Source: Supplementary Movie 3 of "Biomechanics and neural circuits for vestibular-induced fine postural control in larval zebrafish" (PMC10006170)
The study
The authors roll-tilt 6-day-old zebrafish larvae in a small water-filled chamber, film them in the dark under infrared light, and ask how they respond and which neurons and muscles are involved. Trials with swimming were left out.

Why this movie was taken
The larva is free (not embedded), with its pectoral fins and swim bladder left intact, but in 0.8% methylcellulose. This thickens the water and was expected to slow movements so they are easier to see. The chamber is tilted left side down, up to 20° (15°/s). Top left: frontal view, mirror-flipped so left (L) and right (R) match the other view. Right: dorsal view, head at top. Lower left: chamber tilt angle against time, -2 to 8 s, tilt starting at 0 s. Both cameras turn with the chamber, so the dorsal camera does not stay vertical; displayed frontal images may have been counter-rotated (not stated for the movie). Filmed at 100 frames per second; no fluorescent marker; no scale bar visible. Any arrowheads were added by the authors.

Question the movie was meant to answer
What do the head and body of the larva do, and when, when the chamber is rolled to one side?

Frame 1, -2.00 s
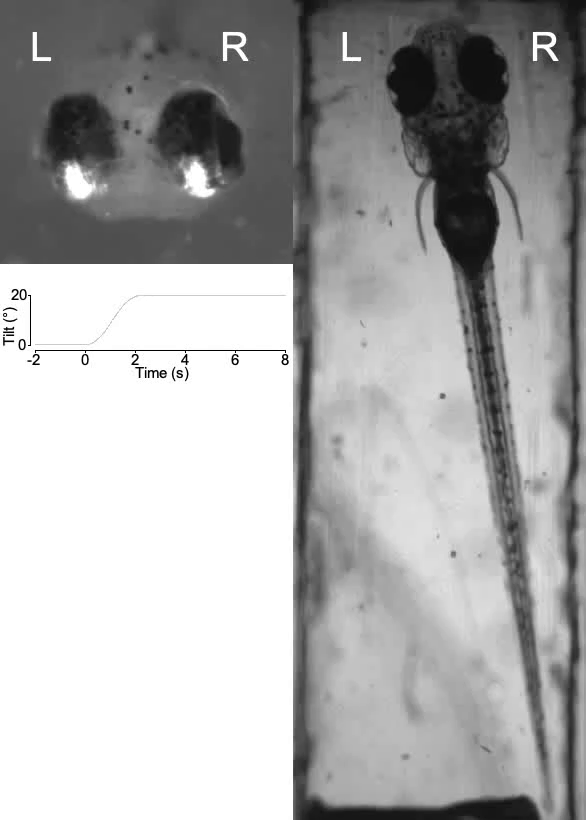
A 6-day-old zebrafish larva must keep its back up although its body is not passively stable: the gas-filled swim bladder lifts the trunk, and a small sideways offset between buoyancy and weight can roll it over. In larval zebrafish generally, roll is sensed mainly by the utricles of the inner ears, where each otolith shifts under gravity and bends hair-cell bundles; the semicircular canals are still too small to sense motion at 5-7 days (PMC10151581). Vestibular neurons relay this to eye-muscle motoneurons, which counter-rotate the eyes, and through brainstem pathways to the spinal cord, which drives trunk muscle and fins. Darkness removes visual cues, so the left-down tilt mainly probes this vestibular loop. Whether the larva corrects its roll without swimming, and with which body part, is the open question; methylcellulose should slow any correction enough to follow it.

At present the larva is at rest and upright, two seconds before the tilt. Its two pigmented eyes sit at nearly equal height in frontal view, so the head shows no obvious roll. From above, head, swim bladder and tail lie almost on one straight line, oblique to the chamber, with no clear bend. Both pectoral fins trail back beside the swim bladder, the right one already standing further from the flank than the left, with no sign of fin beating. This is the baseline posture for comparison.

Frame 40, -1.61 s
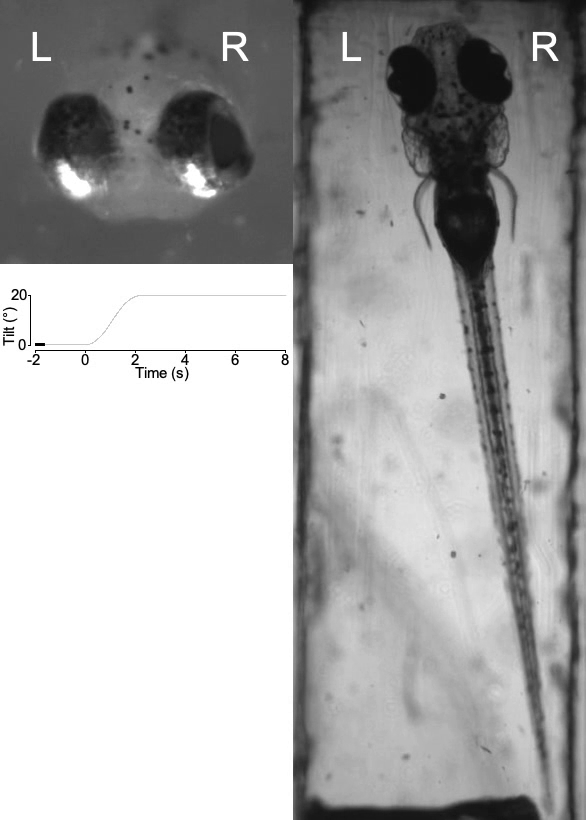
The larva makes a spontaneous eye movement while the chamber is still level, so this is not a response to tilt. Both eyes hold position until about -1.66 s, then turn together by roughly 10°, most of it within 0.05 s. From above, the left eye swings tailward and the right eye noseward. In frontal view, the right pupil now faces further forward, so gaze has shifted to the left. This speed and pairing fit a conjugate horizontal saccade. In vertebrates generally, abducens motoneurons drive the lateral rectus of one eye while internuclear neurons recruit the medial rectus of the other; here that would be left lateral and right medial rectus.

The pigment cells between the eyes stay put, so the head has not rolled, although the line between the eye outlines shifts by about 2° with gaze alone; eye outlines are therefore an imperfect guide to later head roll. The trunk and tail remain straight. The right pectoral fin creeps slowly toward the trunk before the saccade and the left hardly moves, which looks more like a relaxed fin settling back through viscous medium than an active stroke.

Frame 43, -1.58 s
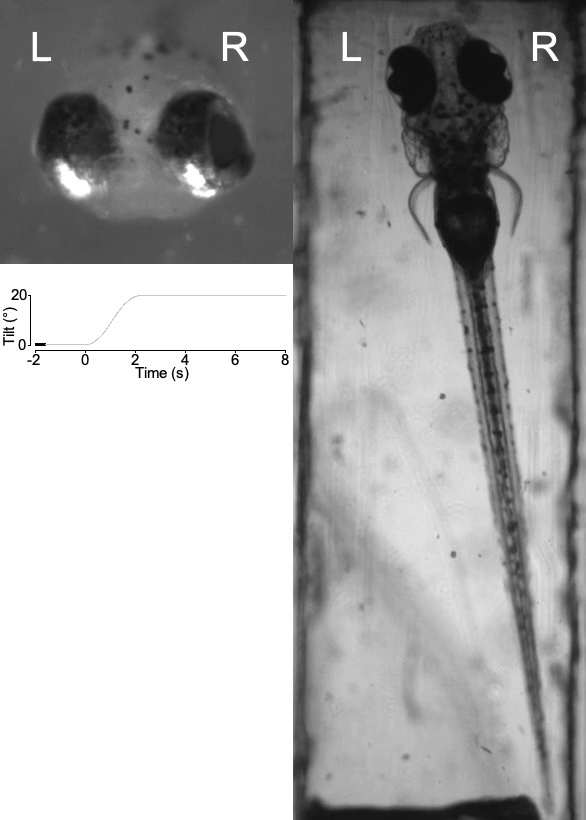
The larva is now moving its pectoral fins while the chamber is still level, so this is spontaneous activity and not a response to roll. Within about 0.03 s both fins bow outward along their middle, while the tips stay close to the trunk and shift only slightly headward. This probably reflects abductor muscles at each fin base starting to pull the fin away from the body, with the thin, flexible outer blade lagging against the drag of methylcellulose.

The two fins move together, and the trunk and tail stay straight. In larval zebrafish slow swimming, the fins commonly abduct together at first but then alternate along with body bending (PMC4097112), so a single joint stroke with a straight body looks more like an isolated fin movement than a swim bout. The eyes hold their new leftward position and the head stays level.

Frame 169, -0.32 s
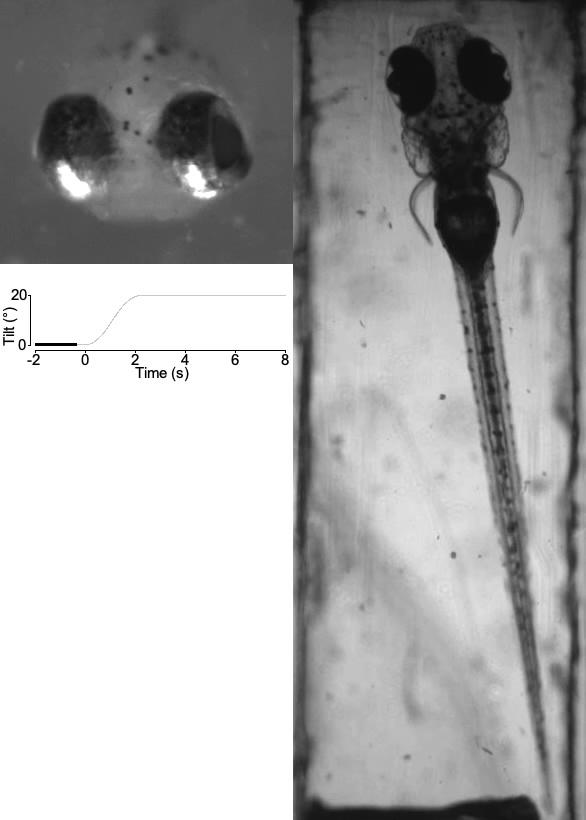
The larva keeps moving its pectoral fins while its body stays still and the chamber stays level. Both fins return to the trailing pose, make another stroke at about -1.0 s, trail again, and by -0.32 s bow outward almost exactly as they did at -1.58 s. Each stroke is therefore single and comes once every 0.6-0.7 s. The fin bows out within about 0.1 s but creeps back over several tenths of a second, so the outward movement is probably driven by abductor muscle, and the late return may be passive recoil through the viscous medium. In other work on larval zebrafish, fin beating has been linked to stirring fluid near the skin for gas exchange (PMC4097112), which is a possible function here. It produces no visible forward movement or body bend.

The eyes stay left of their starting position but drift back by about 3-4°, smoothly and together, while the head does not turn. This fits the slow centring drift expected when the eye-position signal leaks in the dark. The head remains level and the trunk straight, so single fin strokes are part of the pre-tilt baseline, and their mere presence after 0 s would not indicate a roll response.

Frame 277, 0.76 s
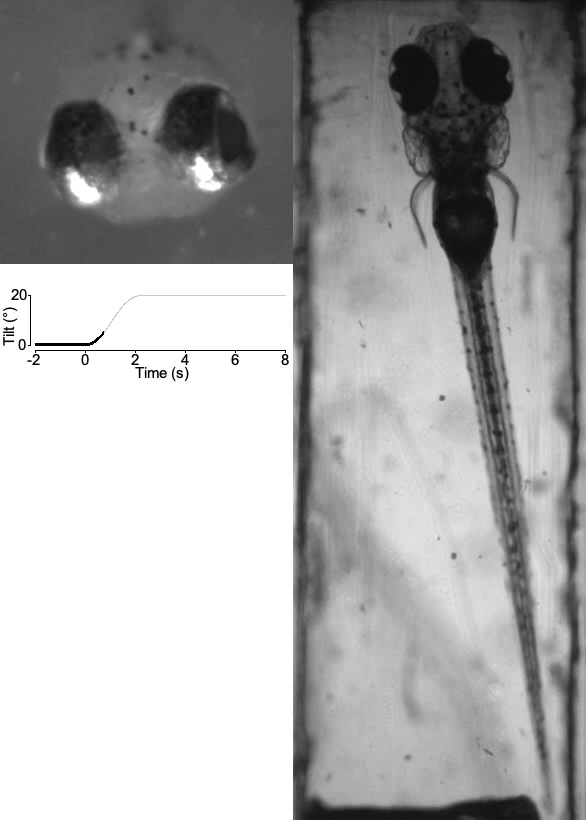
The chamber's roll is now carrying the larva left side down, so its head moves off gravity's vertical and the utricles should be starting to signal tilt. The left eye sinks and the right eye rises gradually after about 0.2 s, until the head has rolled roughly 6° at 0.76 s, at least keeping up with the chamber's 4-5°. The pigment spots between the eyes tip with them, so this is head roll and not another eye movement. The viscous medium probably drags the larva round passively, and an unstable body would add to the roll; any correction is not yet visible.

From above, a faint bend toward the right, ear-up side has crept in since about 0.25 s, reaching about 2° as the head edges right and the swim bladder left. The body varied by only about 0.2° before the tilt, so this is probably a real onset of bending. Both fins make one more joint stroke near 0.2 s and begin another at 0.76 s, as before the tilt, and no eye counter-rotation can be resolved.

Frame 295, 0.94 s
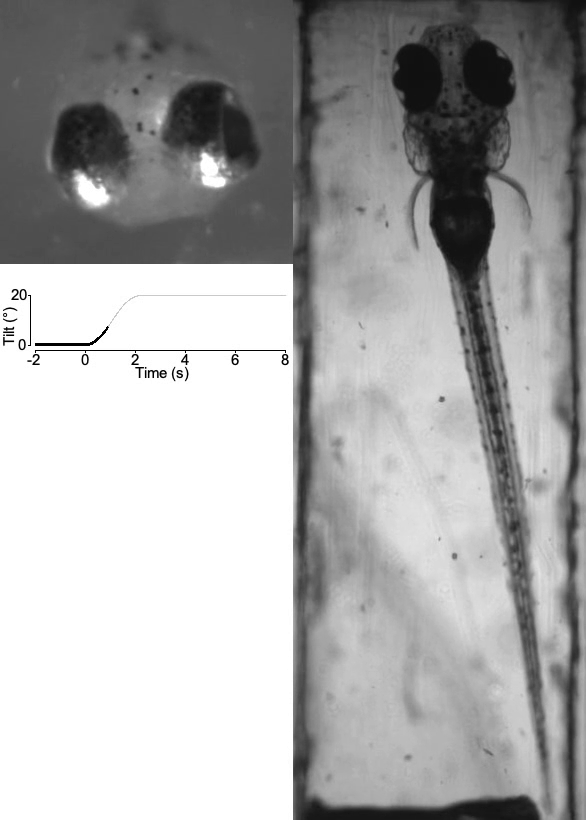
The larva now bends abruptly toward its right, ear-up side while the roll continues. Between 0.76 and 0.88 s the angle between the front of the body and the trunk behind the swim bladder jumps from about 2° to 6°, then holds. From above, the head moves right, the swim bladder left and the mid-tail slightly right, while the tail tip hardly moves, giving a shallow curve with its hollow on the right. The movement is fast and one-sided, and it is not followed by a bend to the other side. That fits active contraction of trunk muscle on the ear-up side, probably under vestibular drive, better than passive dragging or the start of a swim. It may also separate the buoyant swim bladder from the body's weight sideways, creating a righting torque, though this is a guess.

No righting is visible yet: the left eye still sinks and the right rises, and head roll has reached roughly 9°, with the chamber near 7°.

The fins change from single strokes to a rapid run of two or three, starting as the bend does. The right fin swings further out than the left, but it did so before the tilt as well, so the asymmetry is not a roll response; the repeated strokes may be one.

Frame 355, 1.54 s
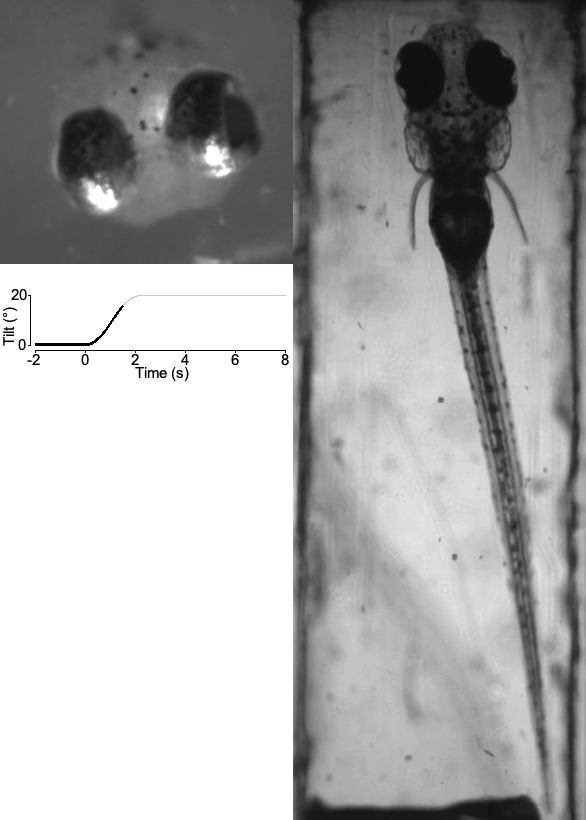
The larva is still being rolled with the chamber faster than it can right itself. The left eye sinks and the right eye rises until the line between them is tilted roughly 16-18°, close to the chamber's tilt of about 16°. The pigment on the head and the chin tip with the eyes, so this is head roll, and no ocular counter-roll can be resolved. Utricular drive should be growing with the tilt, but any righting torque is probably still outweighed by viscous drag.

The rightward bend deepens from about 6° to 8°, mainly in one step between about 1.15 and 1.35 s, and holds steady before and after it. The head moves further right and the swim bladder further left, while the tail tip hardly moves. The larva still rolls with the camera, so perspective adds little to this. A curve that ratchets up and never reverses fits repeated, one-sided drive to ear-up trunk muscle better than swimming.

The same step comes with a second run of two or three quick fin strokes, about 0.06 s apart. The fins start together and then fall out of step, the left out as the right returns, as in the fin rhythm of larval slow swimming but without the body wave. Bend and fin strokes may therefore share one descending command.

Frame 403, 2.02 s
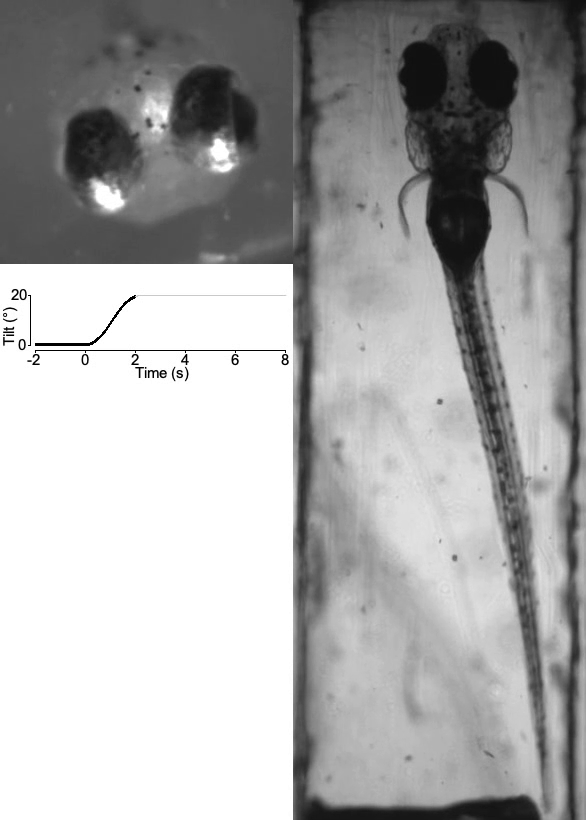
The larva nears the end of the chamber's roll without having righted itself, while its bend toward the right, ear-up side deepens from about 8° to 11°. Head roll is now roughly 19-20°, close to the chamber's tilt. From above, the head edges further right and the swim bladder further left; the mid-tail swings slightly right too, so the curve is centred just behind the swim bladder, which fits contraction of right anterior trunk muscle. The bend again rises in steps, at about 1.5-1.7 s and from about 1.9 s. It keeps deepening as the chamber slows, which suggests that tilt angle contributes as well as roll speed, though muscle pulling slowly against viscous drag could look similar.

A longer run of four fin strokes per side, left and right largely alternating at roughly 15 per second, accompanies the first of these steps, and another run begins at 2.0 s. This strengthens the link between fin bursts and bending, although the body shows no swimming wave.

From 2.00 to 2.02 s both eyes start to turn abruptly rightward, by about 6-8° so far, and the right pupil turns away from the front. This looks like the beginning of a rightward conjugate saccade and not ocular counter-roll.

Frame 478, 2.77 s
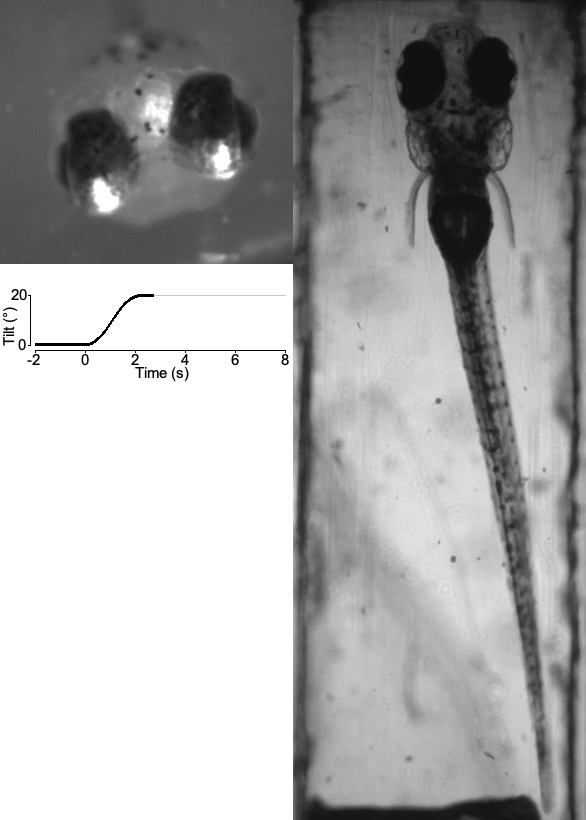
The larva has begun to right itself. The chamber reaches 20° at about 2.2 s and stays there, so it no longer adds roll. From about 2.2 s the right, ear-up eye sinks while the left barely changes height, and the line between the eyes flattens by about 3-4°, with the pigment between the eyes turning the same way. This slow drift without tail undulation fits a righting torque working against viscous drag, though part of the eye change could be gaze.

The rightward bend first deepens to a peak of about 13° at 2.2 s, then relaxes to about 8° by 2.77 s as the head swings back left and the swim bladder right. The bend thus eases as soon as the chamber stops, although head tilt has fallen only a little. Drive from utricular tilt angle alone would not predict so quick a drop; a component tied to roll speed, or to the preceding bursts, probably faded and left a smaller sustained bend.

The saccade ends by about 2.14 s. It turns the eyes some 15-20° in all, carries gaze to the right of its starting position, and brings the left pupil into frontal view. A fourth run of fin strokes ends as the chamber stops, and both fins then trail quietly until 2.77 s. Righting therefore proceeds with the fins at rest, making the bend the likelier source of torque.

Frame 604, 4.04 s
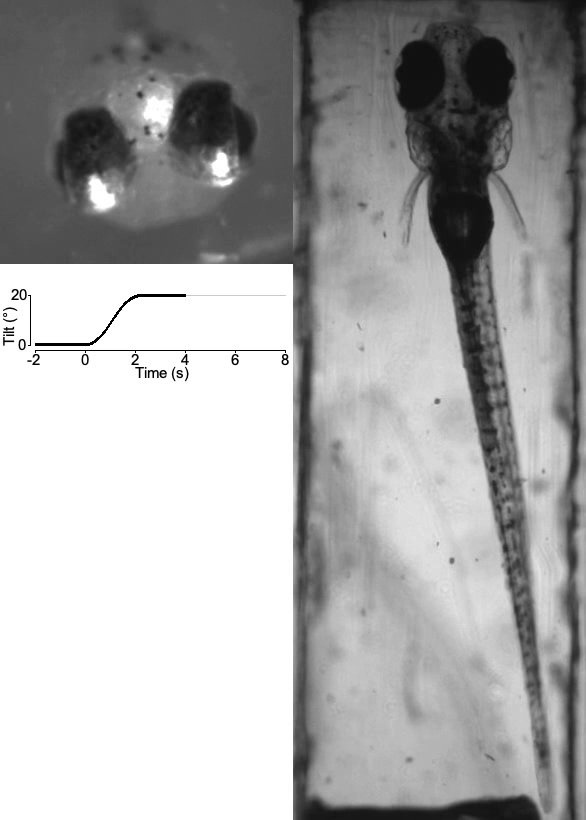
The larva is clearly righting itself without swimming. With the chamber steady at 20°, its left, ear-down eye rises slightly and its right, ear-up eye sinks further, flattening the line between them gradually to roughly 13°. The pigment spots between the eyes turn the same way by about 4-5° and the chin tips too, so this is head roll, resolving the earlier doubt about gaze. The continuous drift and a tail that never undulates fit a small, sustained torque acting against viscous drag.

The rightward bend eases slightly as the head moves left and the swim bladder right. This would fit weaker utricular drive as head tilt falls, as in negative feedback, but the larva now rolls relative to the tilted dorsal camera, so part of the change could be perspective. The remaining curve suggests that anterior trunk muscle is still active.

The pectoral fins keep beating together, so they could contribute, but righting does not follow individual strokes.

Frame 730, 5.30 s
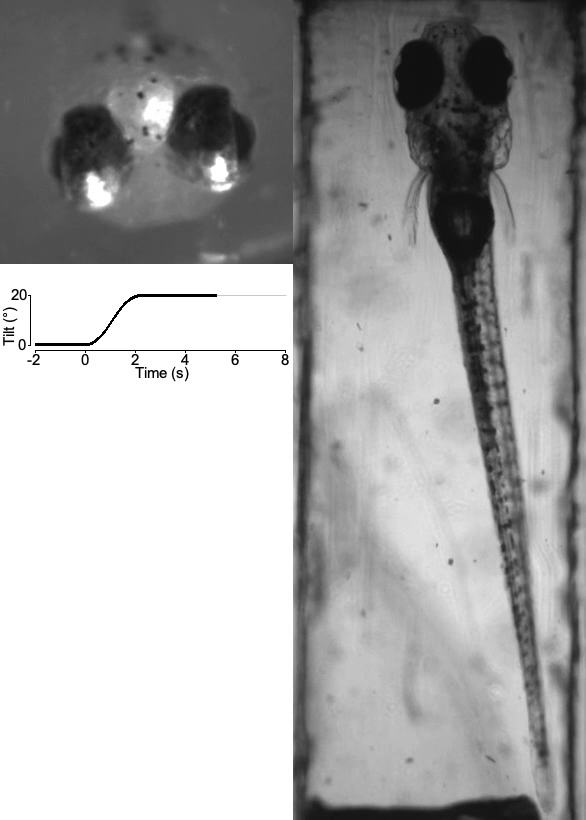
The larva continues to right itself without swimming, and has now undone about half of the imposed roll. With the chamber held at 20°, the left, ear-down eye rises and the right, ear-up eye sinks smoothly, bringing the line between them from roughly 13° to 9-10°. The pigment spots between the eyes and the chin turn the same way, so this is still head roll. The rate, near 3°/s, is about the same as over the previous second, which fits a sustained torque against viscous drag.

The head edges left and the swim bladder right, so the bend appears to relax further as the head nears upright. This again fits falling utricular drive to ear-up trunk muscle, although perspective could mimic so small a change. If the bend supplies the torque, righting should slow as it straightens; no clear slowing is visible yet.

Both fins splay and bow, then draw back toward the trunk, while head roll changes steadily, so righting still does not follow their strokes.

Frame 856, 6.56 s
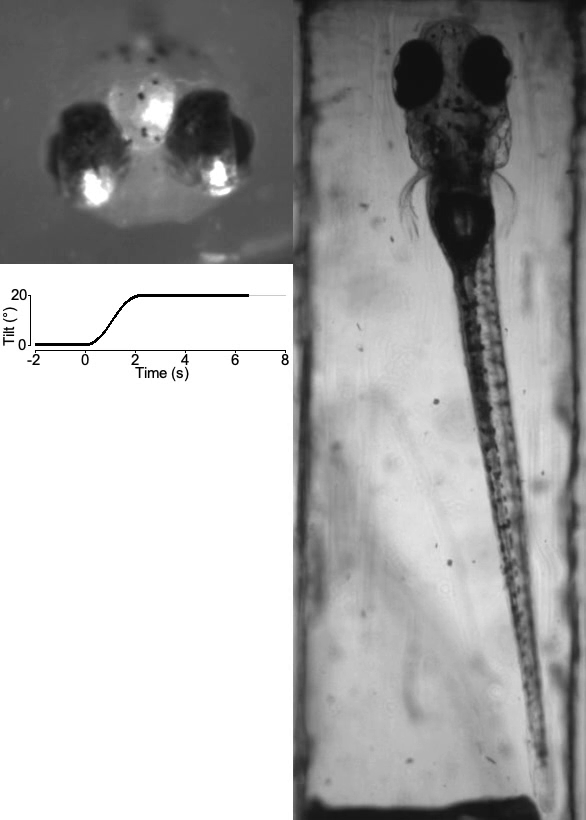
The larva keeps righting itself without swimming and now has only about 6° of the imposed 20° head roll left. With the chamber still held at 20°, the left, ear-down eye rises and the right, ear-up eye sinks. The pigment spots between the eyes turn by a similar 3° or so, confirming head roll. The rate, roughly 2.3°/s, is somewhat below the earlier 3°/s, and eye heights and pigment spots agree that it is no faster. Slowing fits a righting torque that fades as utricular error shrinks.

From above, the head edges left while the swim bladder and tail hardly move, so the rightward bend eases only slightly, by about 1° to roughly 3-4°. Bend and righting rate thus decline together, as expected if the bend supplies the torque, although the larva is now rolled well away from the tilted dorsal camera and perspective could account for a change this small.

Both fins make a brief stroke or two about every half second without matching steps in roll. The chin outline also changes back and forth, perhaps from jaw movement, making it a weaker guide to head roll than earlier notes implied.

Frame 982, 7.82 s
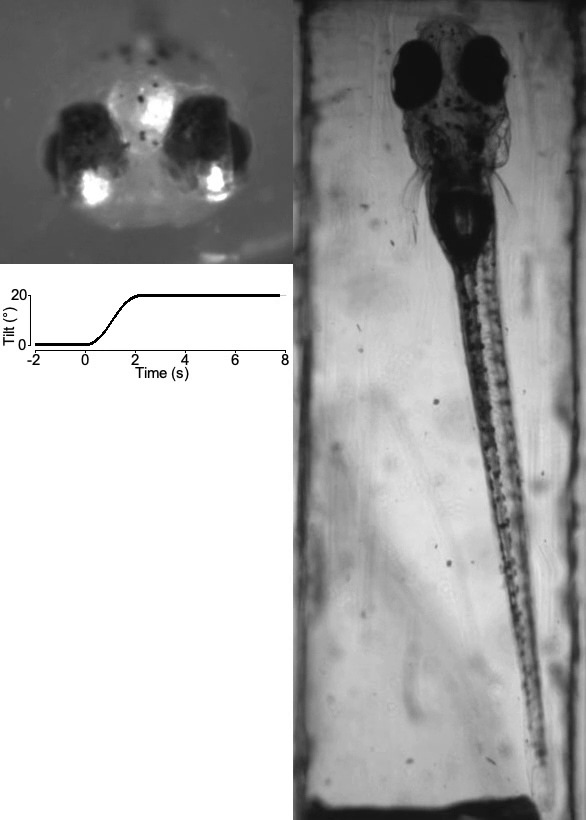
The larva has almost finished righting itself, still without swimming: only about 3° of the imposed 20° head roll remains. With the chamber held at 20°, the right, ear-up eye keeps sinking while the left barely changes height. The pigment spots between the eyes turn slightly the same way, supporting head roll over a gaze shift.

Righting proceeds at roughly 2-2.5°/s, only a little slower than before, although head tilt is now a small fraction of its peak. A torque simply proportional to utricular error should have faded more, so muscle tension or the bend probably outlasts the signal, or buoyancy contributes.

From above, the head edges slightly further left while the swim bladder and tail stay put, fitting late relaxation of the rightward bend, though perspective could contribute. The fins go from bowed to trailing without matching steps in roll. Overall, a slow bend toward the ear-up side and its gradual easing accompany recovery in darkness, but the movie alone cannot prove the bend causes it.

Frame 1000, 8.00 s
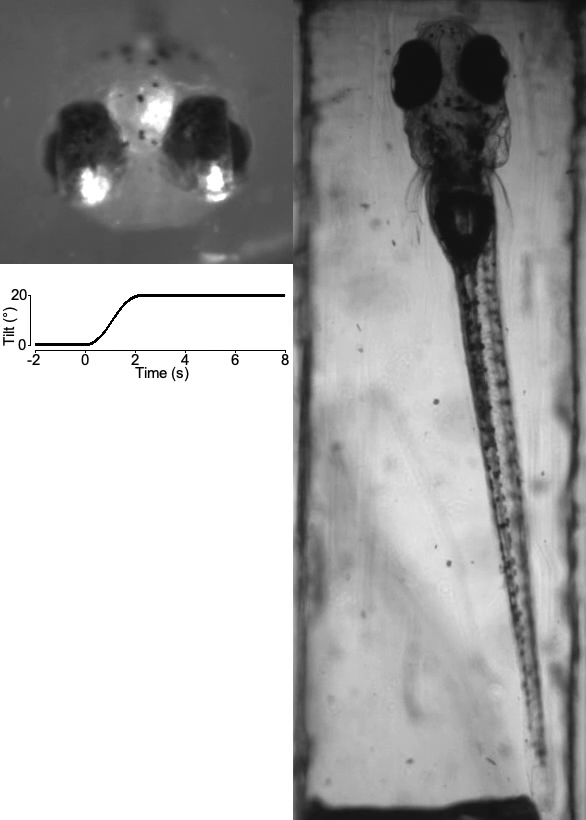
The larva ends the record nearly upright, with about 3° of the imposed 20° head roll left and no swim bout. The chamber stays at 20°, and any further sinking of the right eye relative to the left is too small to resolve over 0.18 s, so these frames cannot show whether righting has slowed or stopped. Head, swim bladder and tail also hold their positions, with at most a small residual bend to the right.

The clearest activity is at the mouth: the chin smooths and its lower edge drops slightly by about 7.91 s, then holds, while the eyes and the pigment between them stay put. This is probably lower-jaw or throat-floor movement, perhaps ventilation, and supports the earlier doubt about the chin as a roll marker. The pectoral fins make no stroke: the right fin only settles slowly back toward the trunk, the passive-looking return that follows each beat, and the left stays trailing. Head posture thus holds while the fins are at rest.

